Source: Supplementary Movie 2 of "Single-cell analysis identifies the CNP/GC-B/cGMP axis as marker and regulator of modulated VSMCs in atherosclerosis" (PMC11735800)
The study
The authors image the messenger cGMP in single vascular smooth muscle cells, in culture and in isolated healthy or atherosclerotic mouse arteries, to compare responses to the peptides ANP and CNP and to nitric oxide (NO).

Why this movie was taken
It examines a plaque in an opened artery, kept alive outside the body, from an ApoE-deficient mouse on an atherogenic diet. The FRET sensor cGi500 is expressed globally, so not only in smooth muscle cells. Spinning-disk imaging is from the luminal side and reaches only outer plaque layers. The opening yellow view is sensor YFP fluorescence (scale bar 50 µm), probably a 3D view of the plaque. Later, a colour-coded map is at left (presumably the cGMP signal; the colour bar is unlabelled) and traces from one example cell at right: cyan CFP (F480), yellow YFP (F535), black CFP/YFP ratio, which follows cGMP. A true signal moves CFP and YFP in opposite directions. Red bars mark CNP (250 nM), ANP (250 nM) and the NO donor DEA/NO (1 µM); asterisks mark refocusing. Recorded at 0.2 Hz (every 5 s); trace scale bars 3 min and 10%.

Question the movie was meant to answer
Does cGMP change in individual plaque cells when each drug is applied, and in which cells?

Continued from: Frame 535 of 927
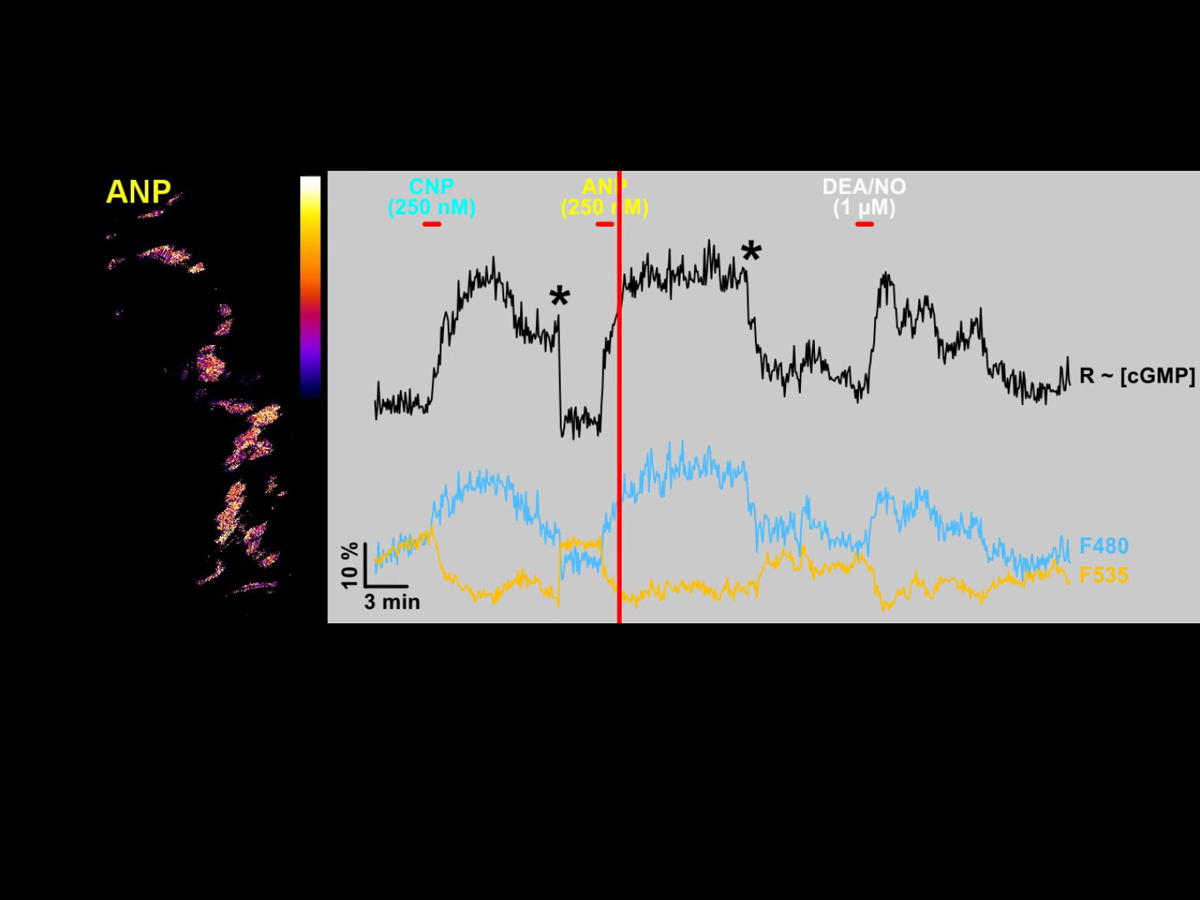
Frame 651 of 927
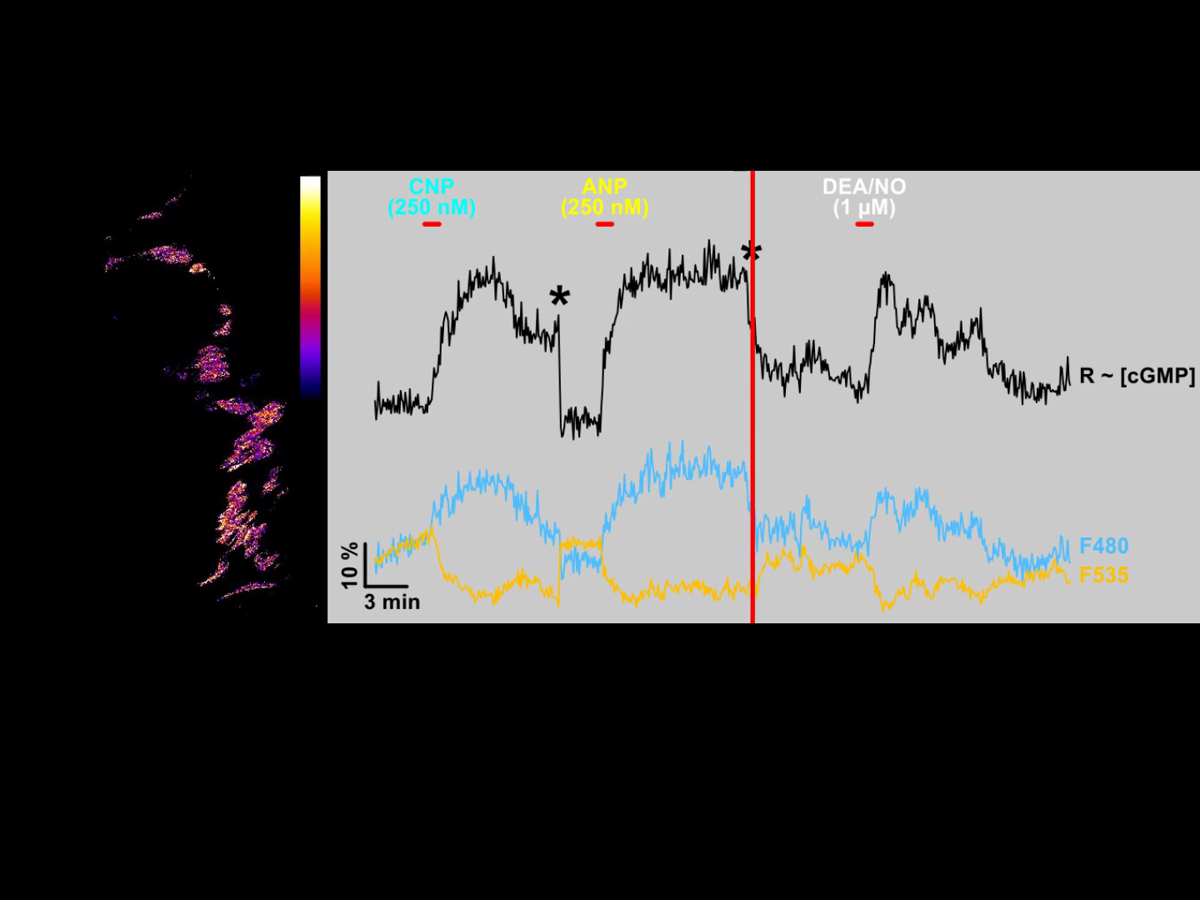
The example cell holds cGMP high for about nine minutes after the ANP bar ends, so GC-A probably keeps making it about as fast as phosphodiesterases remove it. Lingering peptide in the tissue could sustain this, and a near-saturated sensor could hide a slow decline. CFP stays raised and YFP lowered throughout, whereas the partial decline after CNP began sooner.

Neighbouring cells do not all share this plateau. On the map, the rounded clump and parts of the stepped row lose roughly a third of their early rise, other row cells stay level, and the arch keeps climbing slowly. Breakdown, peptide access or focal drift could differ between them.

Right at the refocusing, the arch and much of the row cool in one step, the clump over the next half minute or so, and one small rim cell stays warmer. The cells also fill out, so contraction is not involved. In the example cell CFP drops abruptly while YFP has hardly recovered, which fits a focus change more than simple cGMP loss. Drift may therefore have inflated the late plateau, so the "long plateau" I reported overstates what is known about ANP's duration. True clearance may already have begun, but this step cannot time it.

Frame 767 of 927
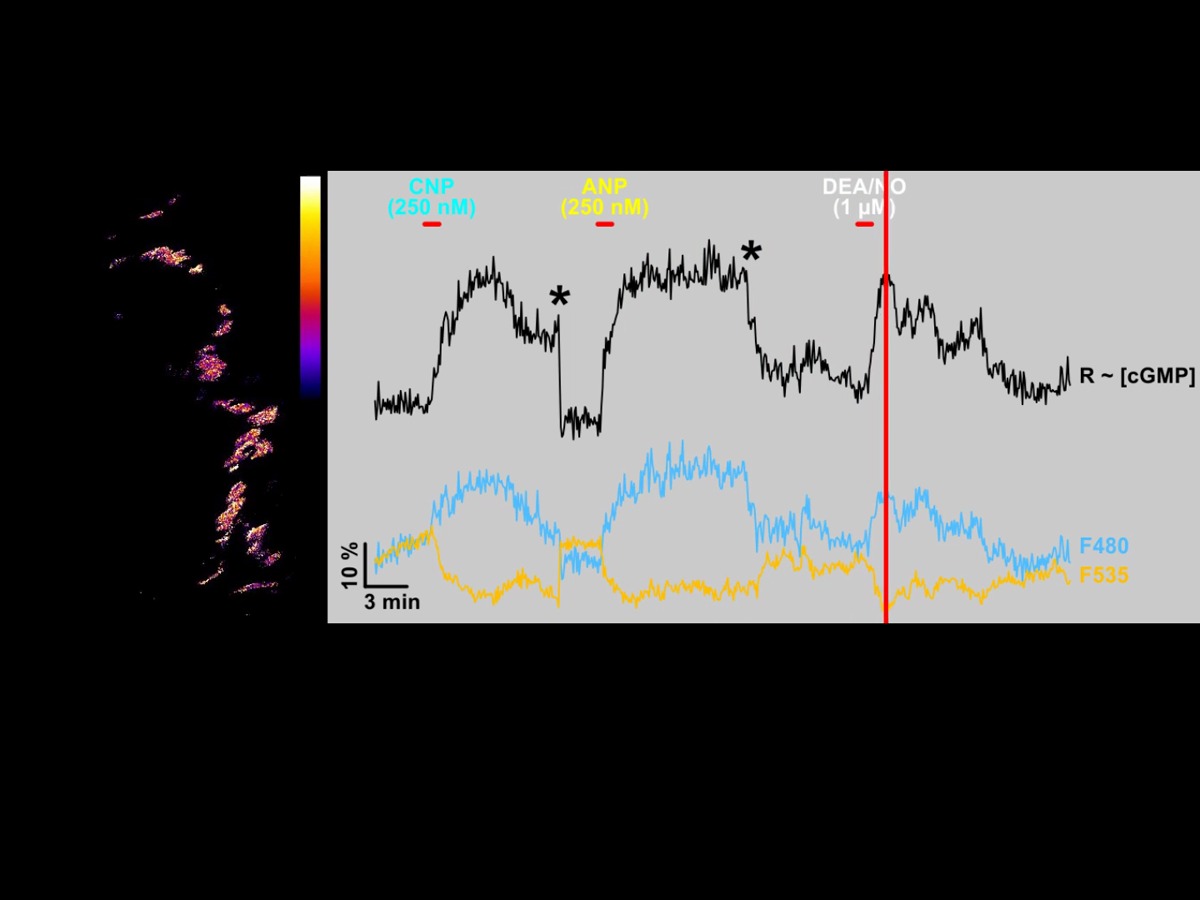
Plaque cells raise cGMP a third time, now after DEA/NO and most likely through soluble guanylyl cyclase, which NO reaches by crossing the membrane. In the example cell, the ratio stays near its low until late in the NO bar, then climbs about 25% to its peak in roughly 1.5 minutes. CFP rises as YFP falls, so this is true FRET. The stepped row and arched rim warm again, by only about half as much as with the peptides in most cells, so many peptide-responsive cells probably also contain this cyclase. The small rim cell was already warm. The rounded clump ends lower than the row but rises by a similar amount, while the marginal strand and one cell beside the row rise the most. The arch no longer trails, as expected if NO spreads through tissue more easily than peptides.

Before NO, the ratio kept falling for about a minute after refocusing while YFP recovered, so real cGMP clearance by phosphodiesterases probably contributed to the drop I attributed mainly to focus. A brief later rise, mostly in CFP with little matching YFP fall, is weak evidence for cGMP. Slight map warming in a few cells before NO likewise makes the baseline less than fully settled.

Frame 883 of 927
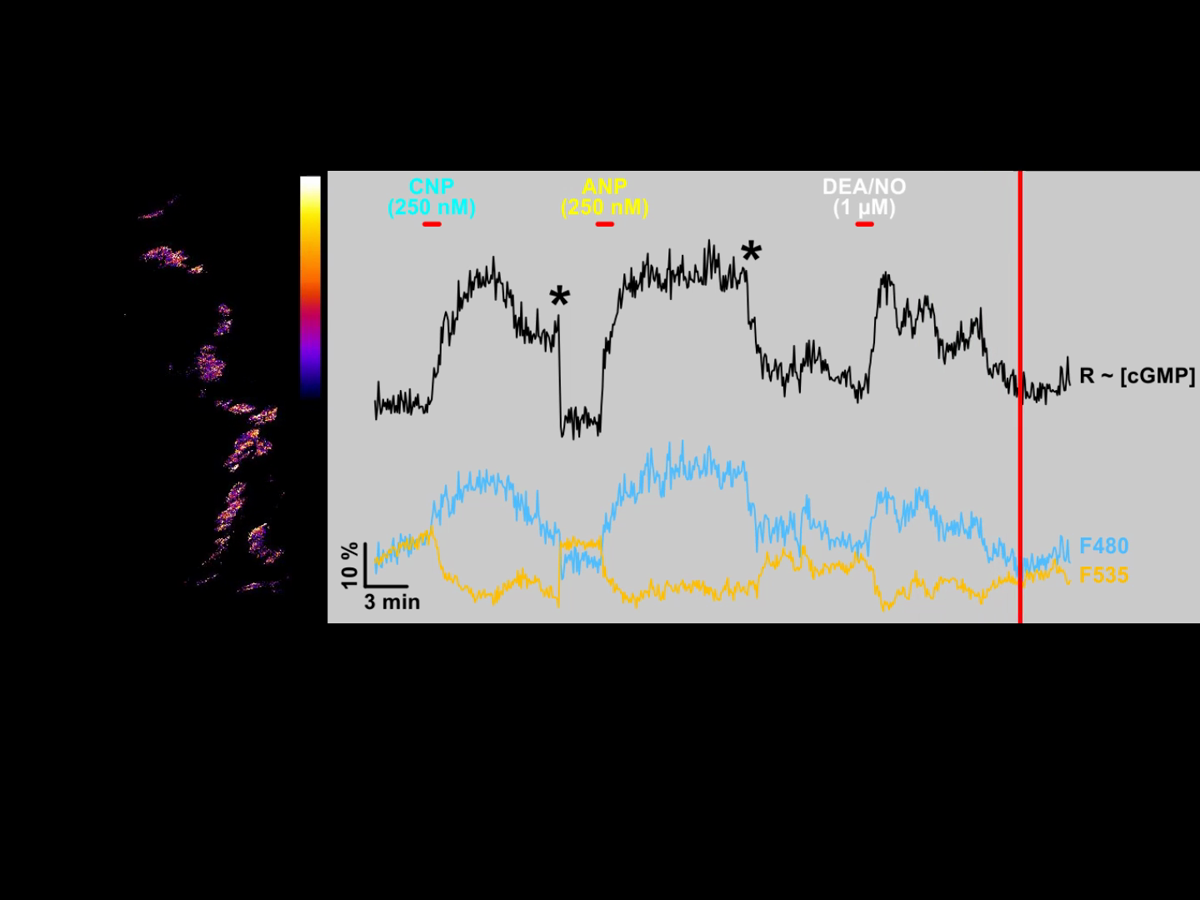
The plaque cells now clear the cGMP made in response to NO, probably because NO is running out and phosphodiesterases outpace the remaining synthesis. In the example cell, the ratio loses nearly half its rise within about a minute of the peak, as CFP falls and YFP recovers. It is back near its pre-NO level only after about nine minutes, so NO's effect is less brief than I first suggested. No refocusing interrupts this fall, making it the movie's cleanest view of clearance, although the cells thin on the map as if focus were drifting.

Two partial rebounds interrupt the decline. The first is mostly a CFP rise with no net YFP fall. In the second, YFP falls by about 4% while CFP stays nearly flat. Neither shows the mirror-image change of the drug responses, so renewed cGMP synthesis is not established. Both channels also finish lower than before NO, probably from bleaching or drift.

The stepped row and rounded clump cool gradually, so clearance is shared, though patches in the stepped row and rim stay warmer. Slower breakdown or noisy pixels could explain these. Together, the three responses show cGMP signalling in many plaque cells, but not which cell types they are.

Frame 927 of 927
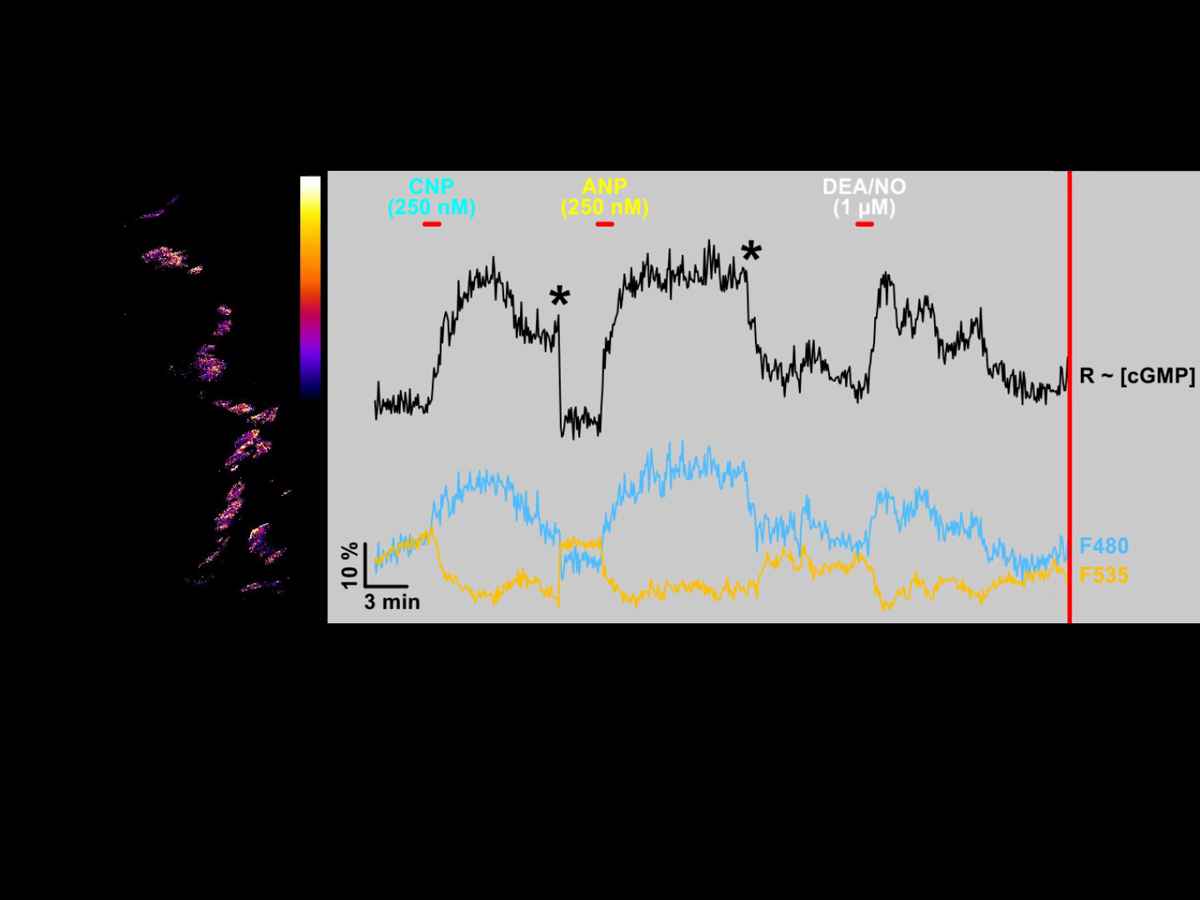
The plaque cells have settled near their pre-NO cGMP level, so phosphodiesterases have probably removed most of the NO-evoked cGMP. For almost three of the last 3.5 minutes the example cell's ratio stays low, with no sign of a delayed second wave. In the last 50 seconds or so it turns up by a few percent: CFP spikes twice while YFP slips by about 4%. This could be a small real cGMP rise, but it is brief, noisy and follows no drug.

Until then CFP and YFP drift upward together, which bleaching would not allow. Focal drift therefore explains their earlier loss better than the bleaching I offered as an alternative. The arch and a rim cell warm slightly at the end, but the stepped row and rounded clump hardly change, so there is no coordinated new response. Warm patches persist in the row and rim, so not every cell is clearly back to baseline.

The example cell raised cGMP after all three drugs, and many imaged cells probably share this ability. Because the sensor is global, identifying them as smooth muscle-derived needs lineage or protein markers.

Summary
Elongated cells, probably partly smooth muscle-derived, pack into bundles with plumper cells among them (frames 1–211). Optical sections suggest that they form a curved wall around a cell-poor interior (229–301). cGMP reflects synthesis by cyclases against removal by phosphodiesterases.

The roughly 48-minute recording (303–927; times read from the trace) starts with low cGMP. CNP, at about 3–4 min, raises the example cell's ratio to a peak near 8 min, probably through GC-B. It partly declines before refocusing near 13 min. ANP, near 15–16 min, raises it slightly faster, probably through GC-A, and it stays high until refocusing near 26 min. DEA/NO, near 33–34 min, raises it within about 2 min, probably through soluble cyclase. It then falls over about nine minutes, with rebounds, and ends near its pre-NO level at 48 min. CFP and YFP move oppositely at each rise. The steps at refocusing cannot time clearance.

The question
Partly answered. cGMP clearly rises in the example cell after each drug, shown by opposing CFP and YFP changes (traces in 303–927). The map shows individual cells or small groups along the stepped row, arched rim, rounded clump and marginal strand warming after CNP (419), ANP (535) and NO (767), so many probably respond to all three. Size and timing differ: the arch trails after both peptides but not after NO, and most cells rise less with NO.

Which cell types respond remains unanswered: the sensor is global, the example cell is not located, and no lineage marker is shown. One plane of one plaque, without vehicle or blocker controls, cannot establish how common each response is. Carryover between drugs and signals from neighbouring cells also remain possible.

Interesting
1. The example cell holds high cGMP for about nine minutes after the ANP bar ends. In the paper's companion movie, an ANP-preferring cultured smooth muscle cell given the same 250 nM loses half its rise within about three minutes. GC-A may stay active, or peptide may linger in tissue. Low to moderate confidence: the rounded clump and parts of the stepped row decline during this time, and focal drift and sensor saturation could flatten the plateau. Test with dose series, faster washout, a GC-A blocker and phosphodiesterase inhibitors, using focus tracking.

2. The arch reaches half its rise about 20–30 seconds after most of the row, clump and strand with CNP and ANP, but not with NO. Peptides may reach it more slowly than the small, membrane-crossing NO. Low to moderate confidence: it is one plane with noisy pixels, and one row cell is also slow with CNP. Test with per-cell traces, randomised drug order and a labelled peptide, then staining for GC-A, GC-B and soluble cyclase in the same cells.

3. Small round sensor-free spots dot elongated cells beside the cell-poor area (233). They could be lipid droplets, suggesting foamy smooth muscle-derived cells. Moderate confidence in vacuole-like spots, low in identity. Test with a lipid dye and smooth muscle lineage tracing, and ask whether lipid load alters cGMP responses.

